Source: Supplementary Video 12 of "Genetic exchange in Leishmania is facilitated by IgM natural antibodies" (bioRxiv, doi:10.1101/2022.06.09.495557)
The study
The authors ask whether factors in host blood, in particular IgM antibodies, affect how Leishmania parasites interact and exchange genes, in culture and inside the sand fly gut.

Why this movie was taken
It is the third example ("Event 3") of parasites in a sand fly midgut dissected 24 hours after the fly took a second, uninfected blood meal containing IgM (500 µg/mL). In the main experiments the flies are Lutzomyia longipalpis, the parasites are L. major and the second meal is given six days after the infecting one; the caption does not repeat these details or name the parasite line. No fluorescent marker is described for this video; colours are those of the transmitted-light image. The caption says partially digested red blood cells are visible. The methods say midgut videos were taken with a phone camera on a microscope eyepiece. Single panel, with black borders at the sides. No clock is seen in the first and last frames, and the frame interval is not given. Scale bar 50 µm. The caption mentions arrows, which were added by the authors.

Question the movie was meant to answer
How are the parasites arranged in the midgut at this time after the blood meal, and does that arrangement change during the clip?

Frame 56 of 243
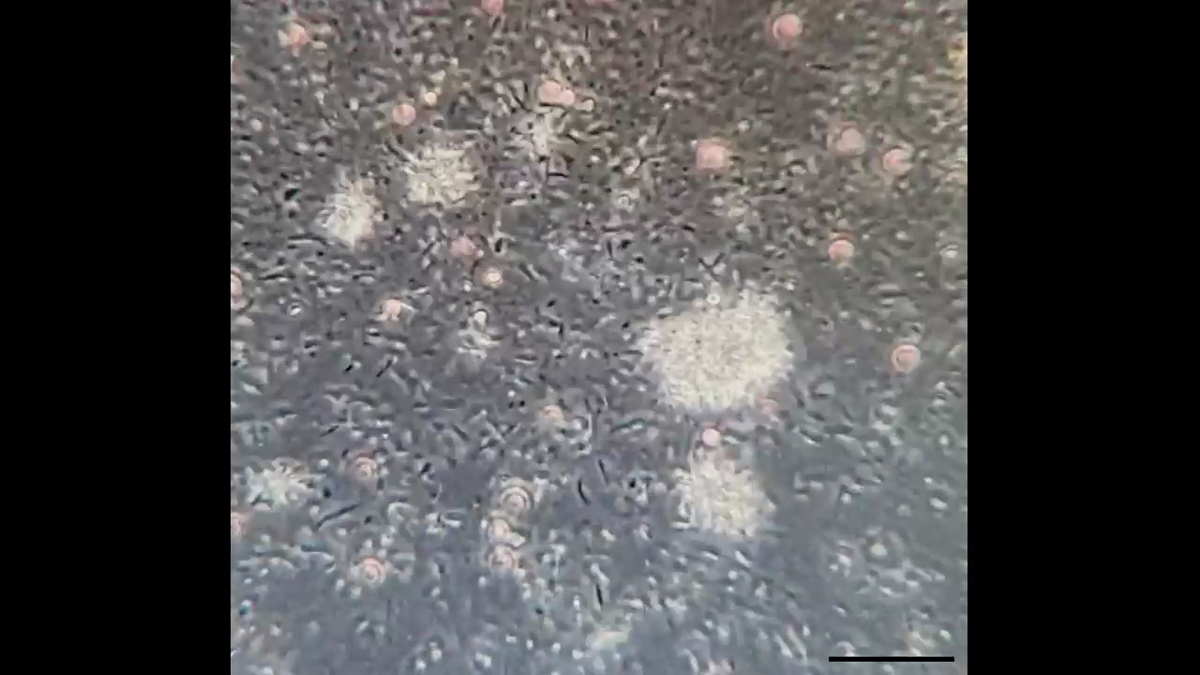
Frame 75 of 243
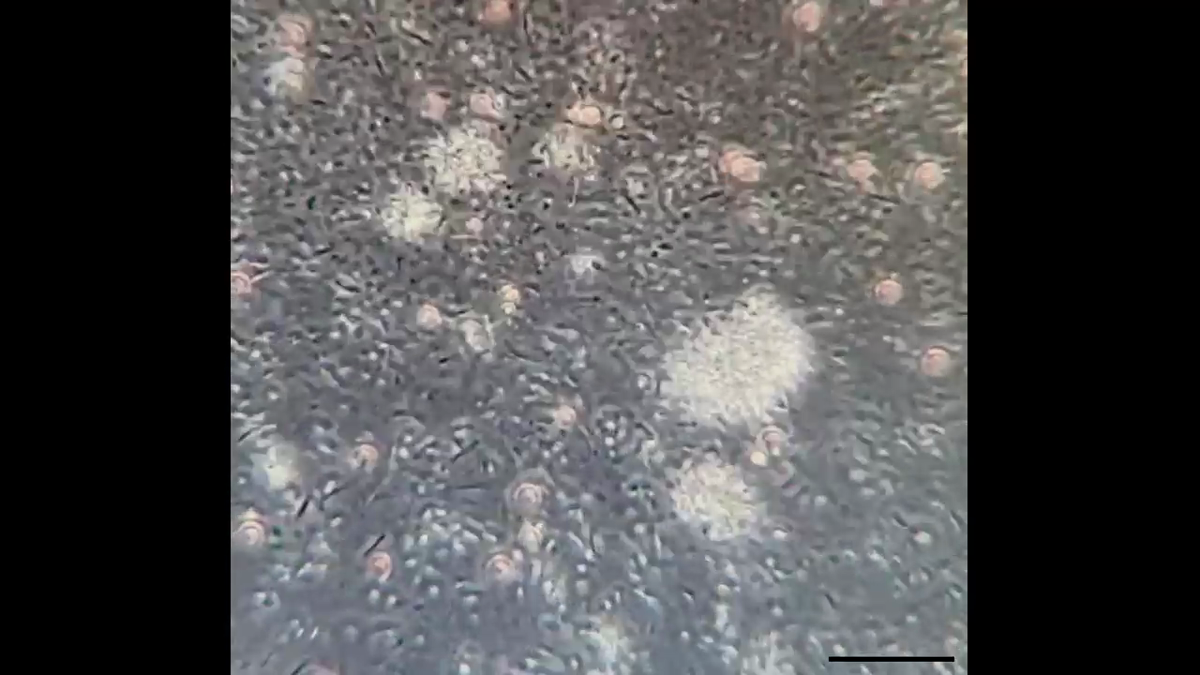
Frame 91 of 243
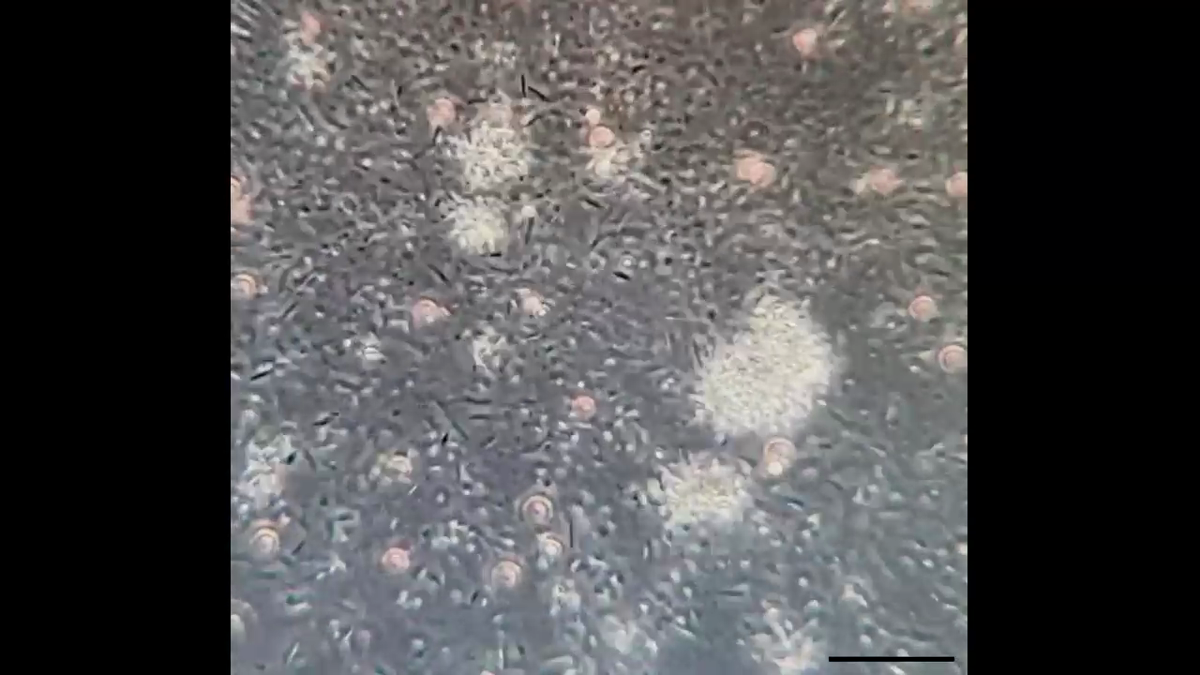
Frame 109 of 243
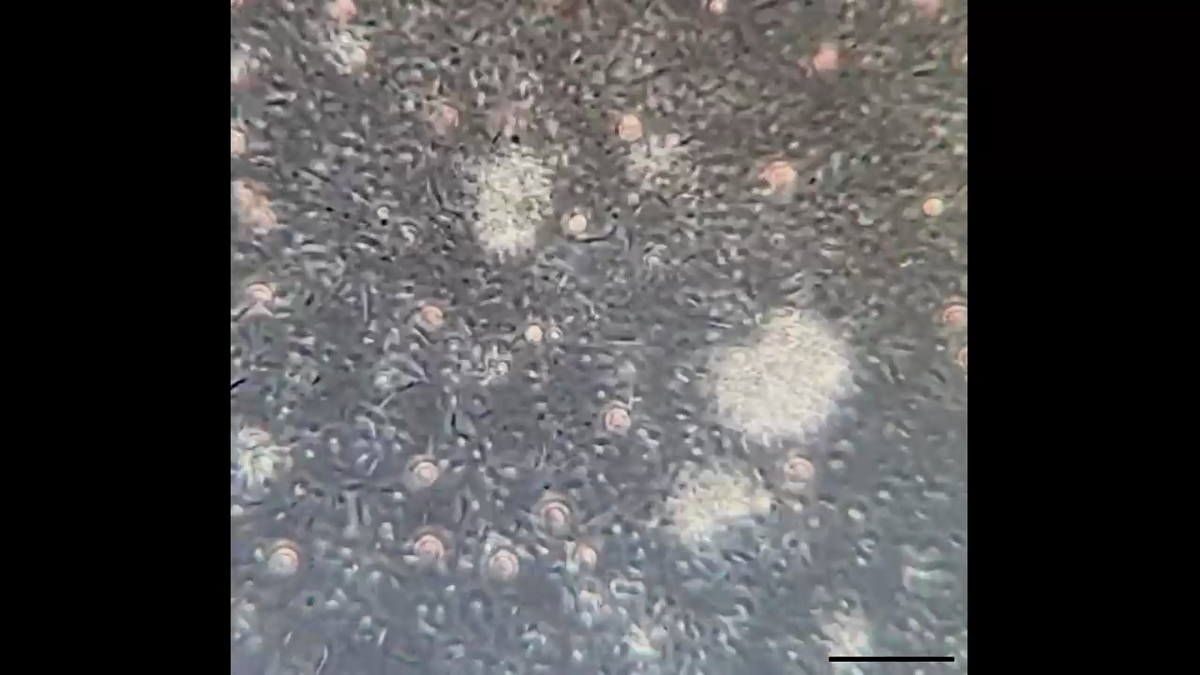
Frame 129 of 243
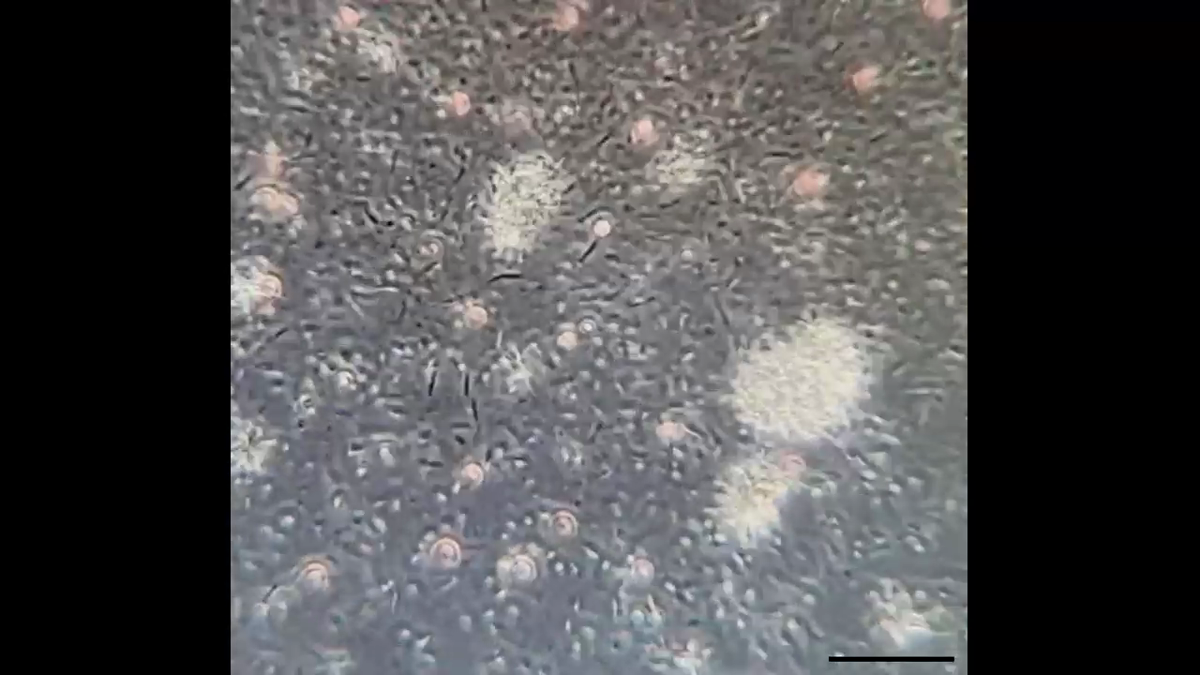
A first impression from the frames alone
Two clumps linger side by side, then snap together with both moving inward. Seen: the pair sits fringe to fringe with two cores about 30 µm apart from about frame 75 to 101. The centres then close to about 17 µm in roughly five frames and one oval remains by 109. The lower clump reverses its slow drift away. The third merger also ends with the smaller clump's far end drawing in about 8 µm while nearby red cells move sideways or away. Inference: after a delay for the fringes to interlock, adhesive contacts spreading like a zipper, or flagella attached or tangled across the gap, may pull the clumps together. That would make coalescence partly active or adhesion-driven and not only passive collision. Converging flow remains possible.

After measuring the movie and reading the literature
Touching parasite clumps wait, then close up quickly
In the gut contents of one sand fly, two clumps of Leishmania stayed about 31 µm apart and then halved that distance in about eight frames while nearby red cells did not follow; that clumps merge is already in the paper, this pause-and-close timing is not, and its cause is untested.

Leishmania in the midgut contents of an IgM-fed sand fly form bright clumps that merge. The first reader noticed that one pair sat side by side and then closed suddenly. Nothing in these movies blocks adhesion or swimming, and frames carry no real time, so the cause below is inference.

The pixels bear out the timing. With repeated frames removed, a two-disc fit puts the centres 30-33 µm apart from frame 76 to 98, then 15.4 µm apart at frame 108, with 29 to 17.5 µm covered in four steps. No earlier window of the same length fell by more than 7.0 µm; this one fell by 15.7. The joint outline shortens too.

Two details change. The wait is not a rest: the lower clump slides about 45 degrees round its partner at constant spacing. And the closure is lopsided: the larger, upper clump moves 13 µm down, the lower one reverses by only about 3 µm.

Is it just fluid? Red cells directly above the upper clump moved 1 µm or less, and two below moved 1 and 8 µm away; none of 211 overlapping red-cell segments matched the upper clump's downward shift. Against this, a red cell on the right moved partly along, red cells elsewhere reach similar speeds, and their depth is unknown. Projected area drops by about a fifth, so some overlap in depth is likely.

A pause occurred in 3 of 5 events examined. A third merger here has a looser one, then drops from 52 to 41 µm in eleven frames, with too few red cells for a flow test. Video 11 shows a narrow gap for about 80 frames before fusion, by eye. Video 1, in culture with dog serum, has none in 2 of 2. In one of them, strands of elongated parasites or flagella cross the gap at frames 741-743 and the neck then thickens, but spacing was already falling before strands were visible.

I favour contact-triggered, adhesion-assisted joining of motile clumps (about 50%). Whether fringe cells pull, or the upper clump swam in and was caught, is not settled. The zipper idea is untested.

The paper itself says that small clumps fuse into larger ones, in captions and Supplementary Fig. 6; Fig. 2d shows filaments across a cleft in a clump. I found no account of the wait, speed or mechanics; Figs 1 and 4 were not opened. Coalescence through protrusions is reported for cancer cell clusters (PMC10483614, abstract only). This is a modest addition to a reported event. The decisive test is fast, timed, in-focus imaging of pairs with beating and immobilised flagella.

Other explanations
1. Self-propelled collision then capture: beating flagella drive A into B and adhesion only holds it. For: A does most of the moving; Video 1 clumps wander and approach before any visible strand. Against: closure starts after about 20 frames of near contact and stops at overlap. About 28%; may act together with the best explanation.
2. Converging flow. For: local swirl is real (B and a red cell swept along at f76-98); a red cell on the right moved down 5.6 µm during closure; red cells elsewhere reach similar speeds. Against: red cells just above A moved 0.2-1.0 µm while A moved 13; those below did not rise. Flow confined to another depth is not excluded. About 12%.
3. One clump sliding over the other in depth. For: projected area fell about 20%. Against: one outline persists (to f124; later contact sheets) and Video 1 shows in-plane joining. About 8% as the whole story; probably contributes.
4. Tracking, splice or frame-repeat artefact: under 2%.
Zipper-like spread and tangled flagella cannot be told apart here.

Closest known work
Nearest paper opened: the source preprint, 10.1101/2022.06.09.495557; same clumps, fusion stated. Left as new: only the pause-and-close timing in two gut pairs, its lopsidedness, and the red-cell comparison in one.
No other paper was opened. Abstract openings only: PMC10483614, cancer cell clusters coalesce through protrusions and outgrowths reaching to the neighbour; same idea of bridges, but actin-driven tissue cells and not antibody-held flagellates. PMC8358442, ovarian cancer spheroids that permit coalescence. PMC3723561 and PMC8794473, L. major mating in flies and stress-induced hybrids in culture; the openings do not mention clump fusion.
Four title-and-abstract searches found no study of Leishmania clump fusion kinetics; a limited search.

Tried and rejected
Frame repeats or a splice as the cause of the jump: rejected. Fit swapping as the discs overlap: rejected by outline length. Uniform drift or convergence at the tracked red cells: not supported for the second pair; too few cells for the third. Symmetric pulling of two free bodies: does not fit, A moves far more than B. A pause as a general rule: rejected, Video 1 has none (0 of 2). First fit of the third merger failed on start values, redone. Automatic spacing in Video 1 is invalid once clumps touch (a check then picks up another clump), so later stages are by eye. Not run: no-IgM movies (Videos 6, 7), far end of the third merger's small clump, physical speed.

